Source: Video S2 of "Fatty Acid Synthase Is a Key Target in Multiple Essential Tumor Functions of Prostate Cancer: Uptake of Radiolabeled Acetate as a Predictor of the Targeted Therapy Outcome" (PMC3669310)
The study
The authors ask whether uptake of radiolabelled acetate can predict how prostate tumours respond to FASN-targeted therapy. Separately, they knock down FASN with short-hairpin RNA to see what the enzyme does in tumour cells.

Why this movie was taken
It is part of the description of cell shape and behaviour after knockdown. It shows LNCaP cells (human prostate cancer line) stably transduced by lentivirus with an shRNA against FASN (clone 3128) and selected with puromycin. A companion movie, Video S1, shows cells with a non-targeting control shRNA. Single panel, transmitted light, no fluorescent marker; cells are on a culture plate in a stage-top incubator on an inverted microscope, 10× magnification. The printed clock runs from about 50 s to 5 days 0 h 1 min. The methods say one image every 2 h, but the file has about 180 distinct frames, so the true interval is uncertain; use the clock. Scale bar 200 µm.

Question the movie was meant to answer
What do FASN-knockdown cells look like, and how do they behave on the plate over five days?

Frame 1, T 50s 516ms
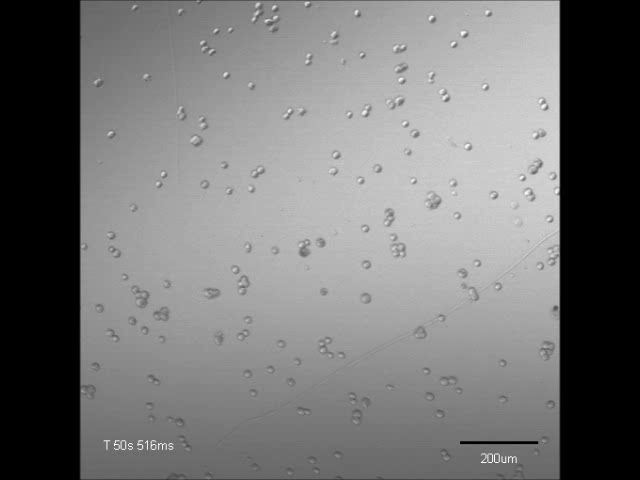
These are LNCaP cells, a human prostate cancer line derived from a lymph-node metastasis. They normally settle on plastic, build integrin adhesions, spread into spindle shapes with thin processes, and grow in loose clumps, although they are known to grip the dish weakly. Like many prostate tumours they rely on FASN, the cytosolic enzyme that builds palmitate from acetyl-CoA and malonyl-CoA using NADPH. Palmitate feeds membrane phospholipids, lipid droplets and protein palmitoylation, so its loss could affect proliferation, survival, or the membrane and cytoskeletal work of spreading and moving. The shRNA lowers FASN throughout the culture, and the five days test which of these behaviours persist. Lipid taken up from serum might partly compensate.

At the start, the cells have not spread. Nearly all are smooth spheres roughly 15–20 µm across, without visible lamellipodia or processes, scattered singly, in pairs and in clusters of a few cells. This is what recently detached and replated cells look like, so the roundness probably reflects early attachment and cannot yet be credited to knockdown. The pairs and clusters may be incompletely dissociated cells or chance contacts; one frame cannot identify them as divisions. A few pale or dark, grainy bodies may be dying cells. Sparse seeding leaves ample free surface for spreading, migration and growth.

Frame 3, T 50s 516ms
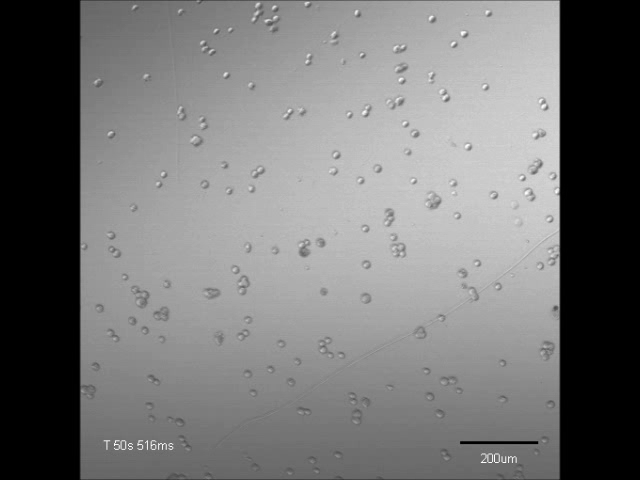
The knockdown cells have not visibly changed: every single cell, pair and cluster keeps its place and its rounded outline, and none has put out a lamellipodium or process. The printed clock still reads 50 s, so little or no biological time has passed, and this is effectively the same moment recorded again. Spreading by integrin adhesion and actin-driven protrusion generally takes tens of minutes to hours, so the stillness says nothing yet about whether FASN loss impairs attachment, movement or growth. This remains the baseline against which later spreading, division or death can be judged.

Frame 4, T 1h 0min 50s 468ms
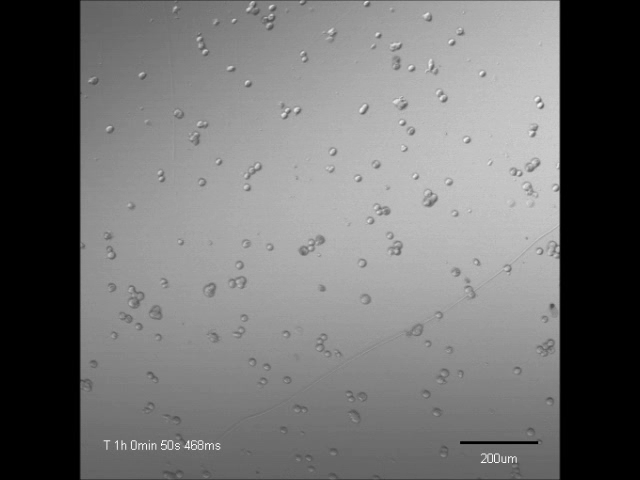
One hour in, a few knockdown cells have begun to deform, but most have still not spread. Near the upper edge of the field, several cells in small groups have changed from smooth outlines to angular ones with short projections. These could be the first actin-driven protrusions gripping the plastic, or blebs on stressed or dying cells. At this magnification one frame cannot separate the two.

Contacts between cells are changing faster than spreading. Some pairs and clusters have closed up into smoother, more compact bodies, and a three-cell stack has rearranged into a triangle. LNCaP cells are known to express E-cadherin, so cadherin adhesion pulling neighbours together is a likely cause. Some single round cells have shifted relative to their neighbours without visible lamellipodia, which suggests weak attachment and passive rolling or fluid drift rather than crawling.

Slow early spreading is also usual for LNCaP cells, so FASN loss cannot yet be blamed.

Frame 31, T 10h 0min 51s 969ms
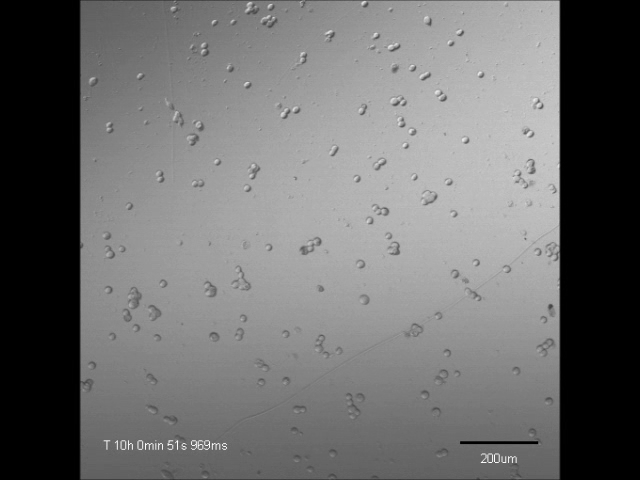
Ten hours in, most knockdown cells still have not spread, but some are dividing while round. Isolated cells with no neighbour close enough to join them pinched into touching doublets within about an hour: one at the left edge lengthened at 6 h and was a pair by 7 h, and another at upper left was a pair at 10 h. The outline of that second cell grew only about 1.25-fold, as expected when one volume splits into two smaller spheres. This is very probably cytokinesis, so FASN loss has not stopped all cells from finishing a cycle already under way. Not every new doublet is a division: one in the upper right half doubled its outline between 2 and 3 h, as if a second settling cell had landed beside it.

The angular cells seen at 1 h need rereading: some were smooth pairs or small groups by 2–5 h, so their projections were not stable spreading and may have been blebbing. One cell at upper left did extend a thin process, and another near the top became pointed for a few hours, so protrusion is rare rather than absent. Clusters have compacted further, while a few singles have faded to pale remnants, probably by death.

The rounding is not yet abnormal. Control-shRNA cells in the companion movie are also nearly all round at 10 h, so slow attachment of the line explains it as well as FASN loss.

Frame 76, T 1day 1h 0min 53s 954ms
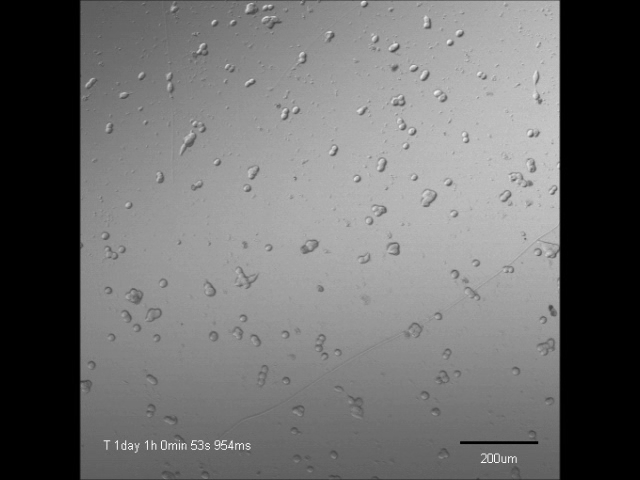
A minority of the knockdown cells can now polarise and crawl, while most remain round and almost fixed in place. At upper left, elongated cells moved apart and one travelled leftward as a spindle before shortening again by 25 h. At upper right, a doublet lengthened by 15–17 h, then resolved into a spindle joined by a thin strand to a rounder cell, either a stretched contact or a persistent division bridge. Several clusters also sent out tapered processes or flattened. Reduced FASN therefore does not abolish actin-driven protrusion in this culture, though these cells may simply have weaker knockdown.

Doublets keep appearing from isolated cells, for example one at right between 20 and 22 h, so division probably continues without spreading. Other clusters have become smoother, consistent with continued cell–cell adhesion. Death accompanies this: a large single cell below centre darkened by 20 h and was only a faint remnant by 22 h. A few new doublets arrived away from any neighbour, probably by drifting, so counts alone would overstate proliferation.

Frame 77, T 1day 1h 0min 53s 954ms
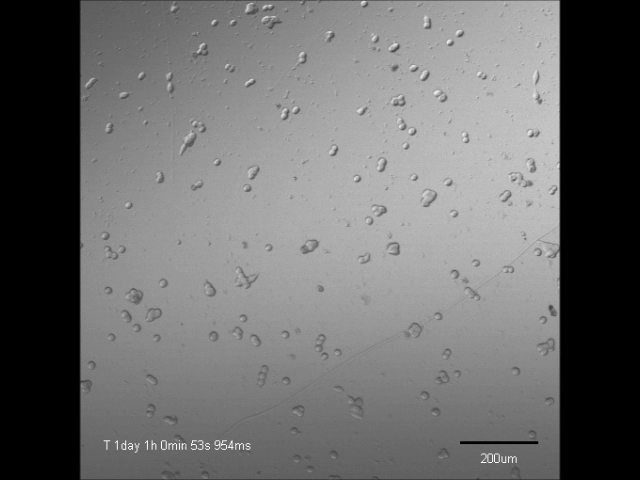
The knockdown cells have not visibly changed: the clock still reads 1 day 1 h, and every single cell, doublet and cluster keeps its outline and place, so this is effectively the same moment recorded again. The stillness therefore says nothing about whether the crawling cells have stalled or division has stopped.

The state at 25 h stands. Most cells remain round, while a few carry processes, including a small spindle cell below centre that lies beside a cluster and seems joined to it by a thin strand. That strand could be a stretched adhesion or a protrusion, and a static view cannot tell which. Such mixed shapes in one culture would fit uneven knockdown or chance differences in adhesion, but neither is measured here.

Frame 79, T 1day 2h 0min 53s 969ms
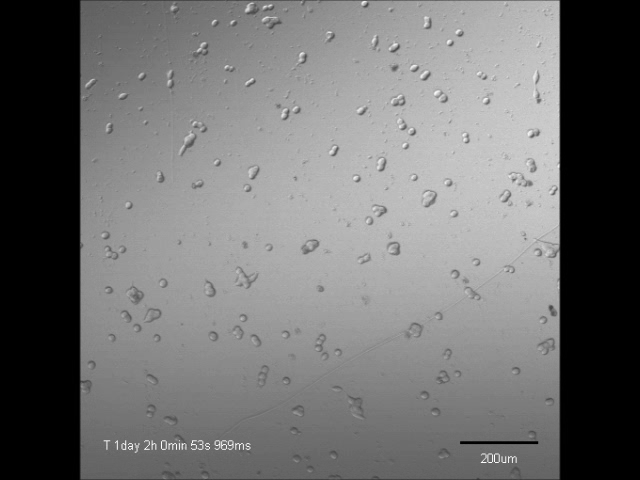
Over this hour a few knockdown cells reshaped while most stayed round and in place, so protrusion and retraction continue as brief, local events. Near the top, right of centre, a compact cell lengthened into a narrow spindle, and at lower left a small cluster drew its pointed corner out a little further, probably by actin-driven protrusion gripping the plastic. The cluster below centre also became slightly more tapered. A curved body right of centre straightened into two clear lobes. It has been a doublet since a single cell split at about 11 h, so these are probably sister cells changing shape together and not a new division.

The long thin tail behind a doublet in the upper half stayed in place, so even a fine process can remain anchored. The spindle at upper right is still joined to its partner by the strand, whose nature remains unresolved. One round cell appeared on bare plastic to its left, probably by drifting in, so it is not evidence of division. Round singles that stayed round moved only a micrometre or two over most of the first day, so weak grip alone does not explain why they fail to spread.

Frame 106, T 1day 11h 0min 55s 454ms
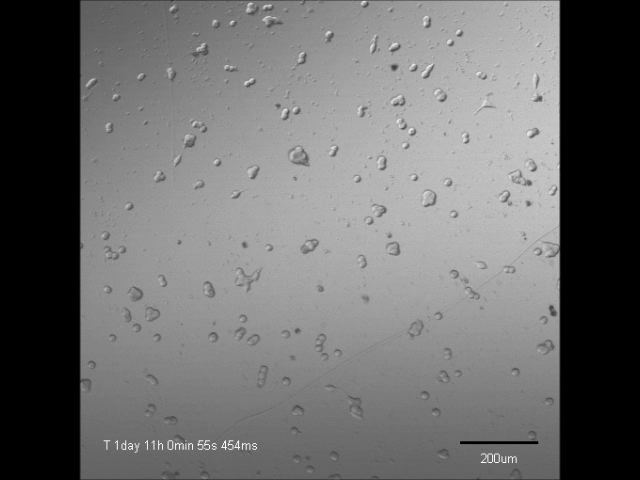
A few knockdown cells now spread firmly and crawl, so low FASN in the culture does not prevent a full spreading response, though these cells may retain more enzyme. The round cell that had just arrived at upper right was still spherical at 27 h, flattened over the next two hours, and by 35 h was angular with long processes, probably held by actin-driven protrusions and new integrin adhesions. Two other round singles became spindles, left of centre and right of centre.

At upper left, the tail of a cell group separated into a spindle still tethered by a thin strand. Below centre, the spindle moved away from its cluster as their link lengthened, favouring a stretched contact or trailing process.

One isolated cell at lower left probably divided: it split into two small spheres at 28 h, which stacked closely at 29–30 h and lay side by side from 31 h. A large clump appeared by 29 h without local precursors, so it drifted in and settled; it later grew a pointed corner. Most cells remain round and nearly stationary.

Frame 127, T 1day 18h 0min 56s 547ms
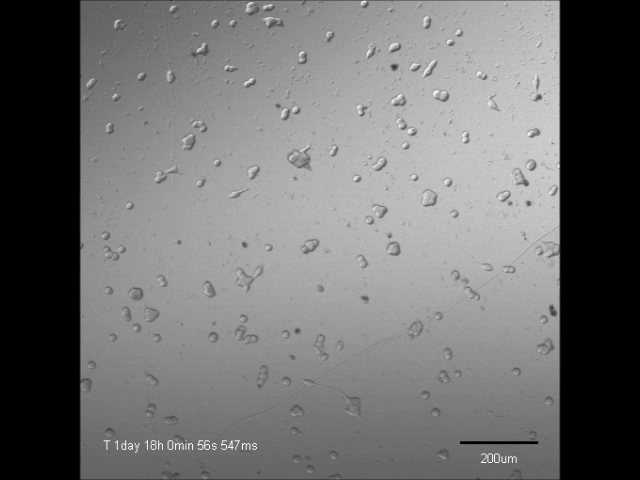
The knockdown cells that can spread are now migrating and changing partners, while most of the culture stays round and fixed. At upper left, the tethered spindle lost its strand, broadened into a triangle by 39–40 h and now touches a neighbouring small group. It has thus moved from one cluster to another, probably by forming new cadherin contacts. Below centre, the cluster flattened within the first hour while its outlying spindle kept crawling away. Their link stretched from roughly 65 to 110 µm without breaking, as expected of a strong contact or trailing process under traction.

The three-armed cell at upper right withdrew its long process by about 38–39 h and is now a narrow wedge slightly farther right, which suggests repolarisation rather than loss of adhesion. The large central clump raised a lasting projection. One round single beside a lengthening doublet is pointed only at 42 h, too briefly to count as spreading.

I see no unambiguous division, and many isolated spheres remain single, consistent with slow cycling or arrest. New bodies at the left probably drifted in.

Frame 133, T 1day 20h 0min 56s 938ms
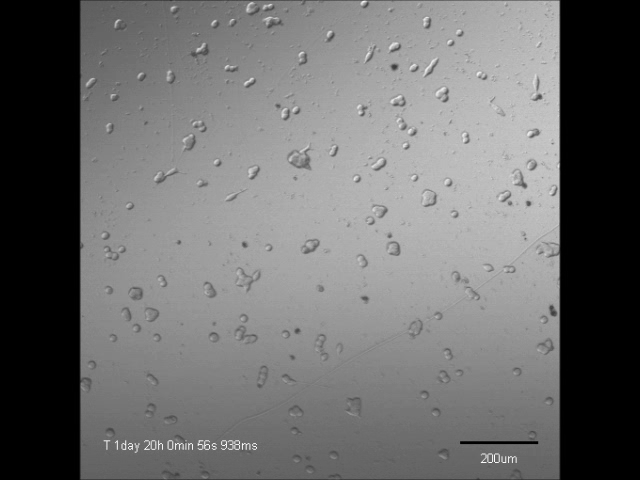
A division is now likely: an isolated doublet of large round cells in the upper right became a three-lobed group by 43 h, with no neighbour close enough to join it. One partner probably completed cytokinesis, so at least some cells in this culture can still proliferate nearly two days on, though most isolated spheres remain single.

Below centre, the crawling spindle reached a round single cell and now sits against it, perhaps forming a new cadherin contact. Its long link to the parent cluster was still stretched at 43 h but had gone by 44 h, leaving a faint trailing process on the spindle side. Traction probably exceeded the strength of the contact or of the process itself.

The wedge at upper right crawled a short way, drawing out a thin tail. Spreading remains reversible: the pointed single beside the lengthening doublet rounded up again within an hour. Most other cells barely moved.

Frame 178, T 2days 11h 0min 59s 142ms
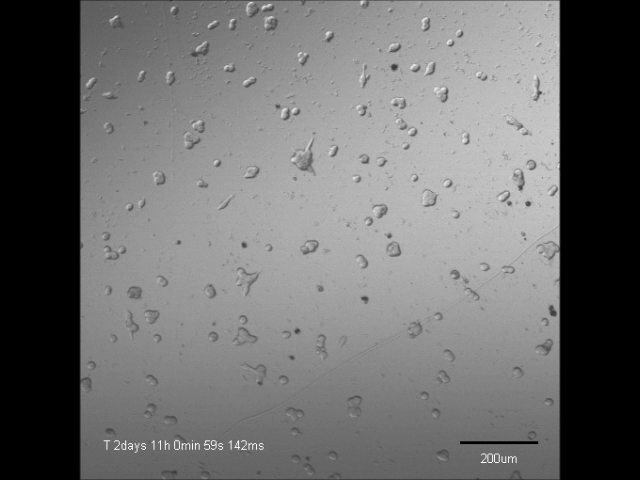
Over these 15 hours the spreading minority is rearranging the small groups, joining some and leaving others, while round cells divide beside them. Below centre, the crawling spindle did not stay with the round single. It reached a neighbouring cell column by about 48 h and had drawn in against it by 56 h, leaving the single behind and completing a passage between clusters. At upper right, the wedge crawled to a doublet by 49 h and stayed aligned with it. Several neighbours at lower left also closed into larger groups. Protrusive crawling probably makes the contacts, and cadherin adhesion then holds some of them.

Contacts also fail: at upper left a spindle extended away from its group and was free by 56–59 h, while the lengthening doublet right of centre spread pointed ends, then separated into two rounded cells. That separation adds no cell.

Proliferation does add cells. Three isolated round singles toward the upper left, two of them near the upper edge, became doublets at about 56, 58 and 59 h with no free neighbour close enough to join them, so cells that have not visibly spread can still complete a cycle. Many other spheres remain single and fixed. That is no longer ordinary slow attachment: in the companion control movie almost no round single keeps its shape and place beyond 44 h.

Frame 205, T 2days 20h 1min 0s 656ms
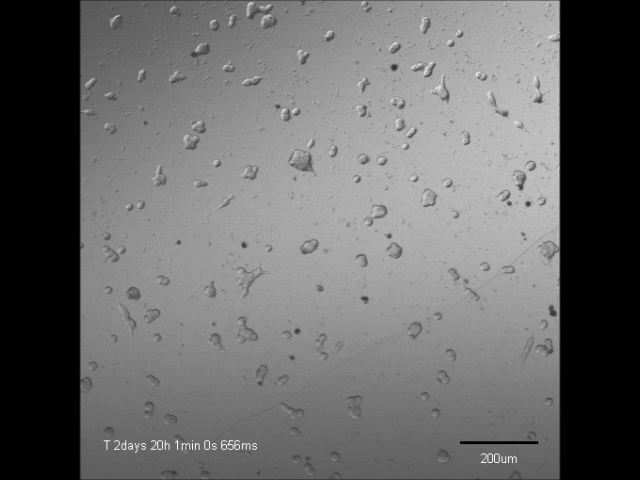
The spreading minority is more active, and contact turnover now runs within hours while most isolated round knockdown cells stay fixed. The compact three-cell cluster at upper right kept its rounded form until about 63 h, then by 65 h had flattened and sent out a long process, so close cell-cell adhesion does not lock cells out of spreading. At lower right, an oval body became a spindle by 63 h and crawled roughly 60 µm to the edge of a group, probably by actin-driven protrusion and integrin traction.

Other contacts gave way: the aligned cells at upper right stretched into a chain, a dark, probably dying body between them, and the leading spindle had detached by 68 h. The large central clump's long projection has become a distinct oval cell at its edge, so what I called a projection was probably at least partly a cell.

Division also continues without spreading. A round single in the upper right half swelled at 64 h, was two-lobed at 65 h and stayed so, probably after mitotic rounding and cytokinesis. A flattened group left of centre turned four-lobed by 68 h, by rounding or division.

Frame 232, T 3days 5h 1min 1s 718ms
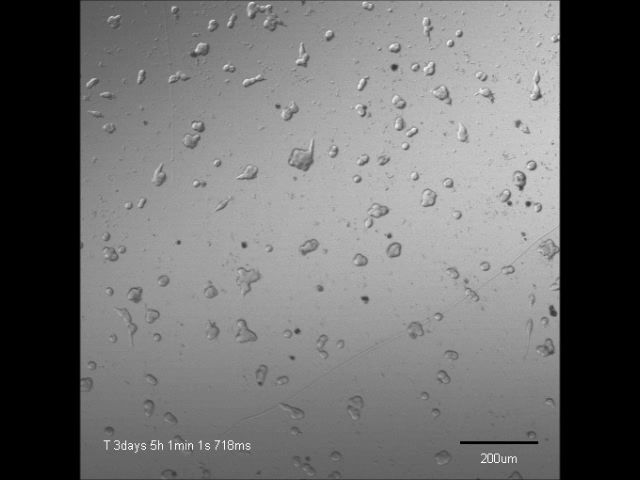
The spreading cells keep building and dropping contacts, while most of the round knockdown cells stay fixed. At upper right, the cluster that had raised a long process withdrew it by about 70 h and grew a new one from its opposite end, toward a neighbouring doublet. By 74–75 h the two nearly bridged, then by 77 h both had shortened. No contact is visible, so ordinary cycles of actin protrusion and retraction would suffice. The dark, probably dying body left its chain between 72 and 74 h and ended against the leading spindle. An unseen strand probably pulled it there, so that spindle may not have fully detached by 68 h.

The four-lobed group flattened again within hours, favouring reversible rounding over division, and the flat cluster left of centre drew in its arms.

Proliferation has not stopped. An isolated round cell right of the central clump turned lobed around 69–72 h and was a doublet by 74 h, probably by division. At upper left, the cell that had left its group as a spindle and rounded up split in two at 72 h, so a cell that has crawled can still divide. The lower-right spindle became two tapered bodies joined by a thin strand without rounding first, so they were more likely two cells travelling end to end.

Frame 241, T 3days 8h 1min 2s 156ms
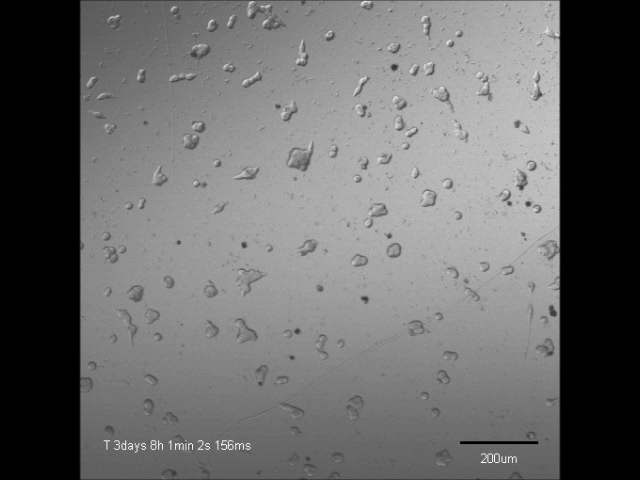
The spreading minority is cycling between protrusion and retraction, and round cells are still joining it. At upper right, the cluster pushed its process out again by 78 h while the facing doublet was still shortening. The doublet then sent a process back by 79 h, and the two tips again lie close without clearly joining. Repeated regrowth toward the same neighbour fits local actin protrusion along an adhesive track or unseen strand, though chance is possible.

Nearby, a ragged cell became triangular by 78 h and reached the doublet above it by 80 h, probably by crawling. A long-round single became teardrop-shaped, an oval cell stretched into a spindle, and flattened groups left of centre drew out new points. Late spreading suggests that some round cells are poorly spread rather than dead.

At lower right, a pair that had drawn together into an oval body showed two distinct lobes again. It has been a pair since about 20 h, so this is not clearly a division. Most isolated round cells stayed fixed.

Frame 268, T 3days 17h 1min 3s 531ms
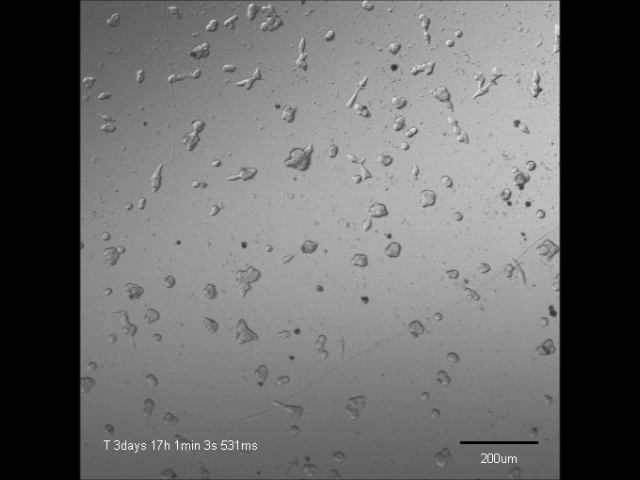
More knockdown cells are polarising, so late spreading is recruiting cells instead of stalling. In the lower half, a round single beside a dark body drew out a taper by 84–86 h, and the round cell below a cluster right of centre tapered by 89 h. A second small round cell in the lower half became a narrow spindle by 86 h, but it had been a spindle on day two and had rounded up since, so it is spreading again. Roundness is therefore a reversible state for some cells, not a fixed loss of the ability to spread.

Proliferation also continues: an isolated large round cell at right contracted at 82 h, became two-lobed by 83 h and stayed so, probably a division.

Left of centre, a group extended a point that pulled free as a spindle by about 86–89 h, while the cells left behind compacted. At upper right, a compact group stretched into a branched chain after 84 h. The two lower-right cells crawled on in line, clearly separate bodies at 80–83 h, then closed up and reached a doublet by about 87 h as the trailing tail shortened. Many spheres remain fixed.

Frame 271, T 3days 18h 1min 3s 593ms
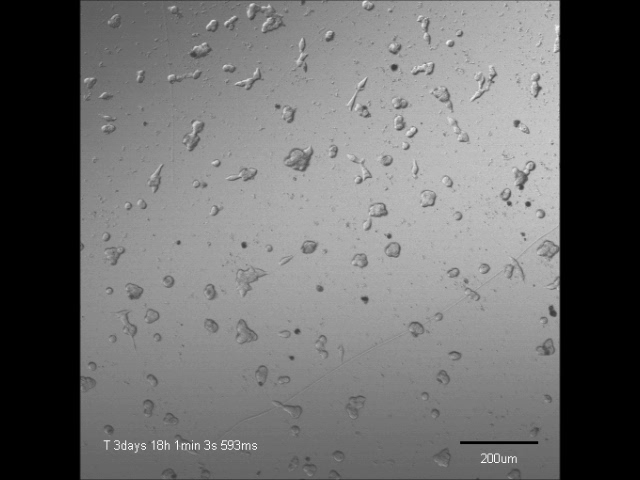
The spreading minority keeps reshaping within the hour, with protrusion and retraction occurring in different cells at once. Left of centre, a flat group next to the one that released the spindle has widened and pushed out a new point of roughly 20 µm. It had held a longer point on the same side until about 87 h and drawn it in by 88–89 h, so this is regrowth at a favoured site, probably by local actin assembly. The point faces the freed spindle, but it did so before the spindle left, so attraction to that cell is not shown.

At right, a cluster with dark, probably dying bodies beside it extended a lobe that now touches a neighbouring round cell, so the spreading side appears to have made the contact. Elsewhere cells drew in: the pointed upper cell of a pair at the far right rounded up, by retraction or perhaps entry into mitosis, and one of the newly formed narrow spindles in the lower half shortened, so its polarity is not yet stable.

A lumpy round body at upper right now looks two-lobed, which is not enough to call a division. Most isolated spheres stayed fixed.

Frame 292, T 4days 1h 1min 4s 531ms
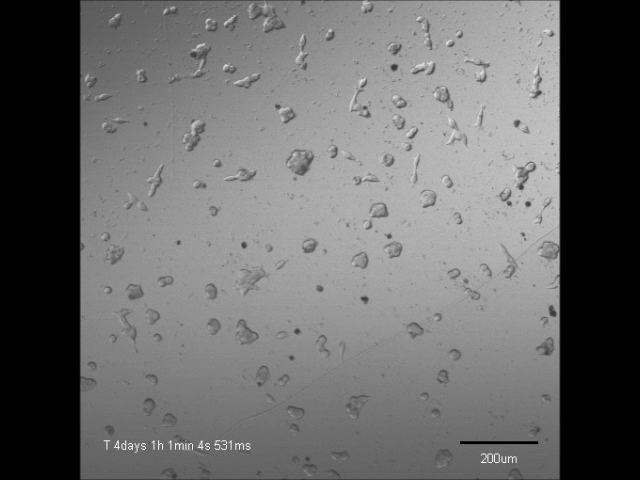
Proliferation is clearer now than at any earlier point: at least six cells probably divided within these seven hours. At far right, a round cell was two-lobed by 91 h; its halves then tapered and drew apart, still joined by a thin strand at 97 h, probably a midbody remnant or stretched contact. Further inward, one round cell split by 92 h and another swelled at 93 h and split by 94 h; two more split near the upper and lower edges at 93–94 h. Most telling, a spindle right of centre drew up into a sphere at 95 h, was two bodies by 96 h, and both halves spread at once, end to end. Spreading cells thus round up for mitosis and respread within an hour or two. My picture of mostly non-cycling spheres was too strong.

A body at left also became two-lobed at 93 h, but it was already a compacted pair, so it may only have reopened.

The branched chain at upper right stretched until its lower cell broke free by 93–94 h as a crawling spindle, while its partners compacted, then extended sideways. At left, the two cells born at 72 h became pointed and moved apart beside a single that stayed round. By contrast, the large central clump drew in its projecting cell and rounded up, probably through cell–cell adhesion and cortical tension.

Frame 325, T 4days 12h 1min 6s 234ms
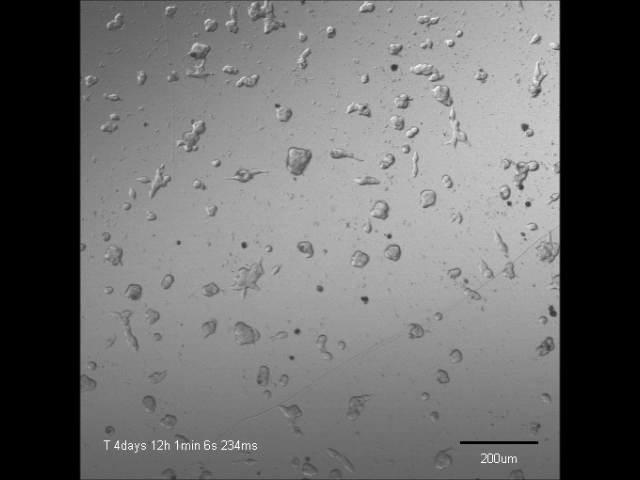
The spreading knockdown cells are now crossing open plastic to change groups, showing that some can sustain traction for hours. At right, an isolated spindle retracted, crawled toward the cluster with dark, probably dying bodies, and stretched across the remaining gap by 102 h; it was drawn in by 106 h and now forms the cluster's side arm. Near the upper edge, an elongated cell left its rounded partner and joined another group roughly 100 µm away. Protrusion and integrin traction probably drive these moves, with cadherin contacts then holding the cells.

Other links parted. The upper-centre chain split by 102 h, and both parts became compact. The presumed daughters at far right lost their strand by about the same time and are now separate bodies, which strengthens the case for a completed division.

Proliferation continues in both kinds of cell. Left of centre, a cell that had lived as a spindle since day two rounded up and split in two at 102 h, and a round cell right of centre became two-lobed by 106 h. The far-right cluster has also spread spiky margins, so compact groups still respond. Even so, many small clusters and singles remain rounded and nearly stationary.

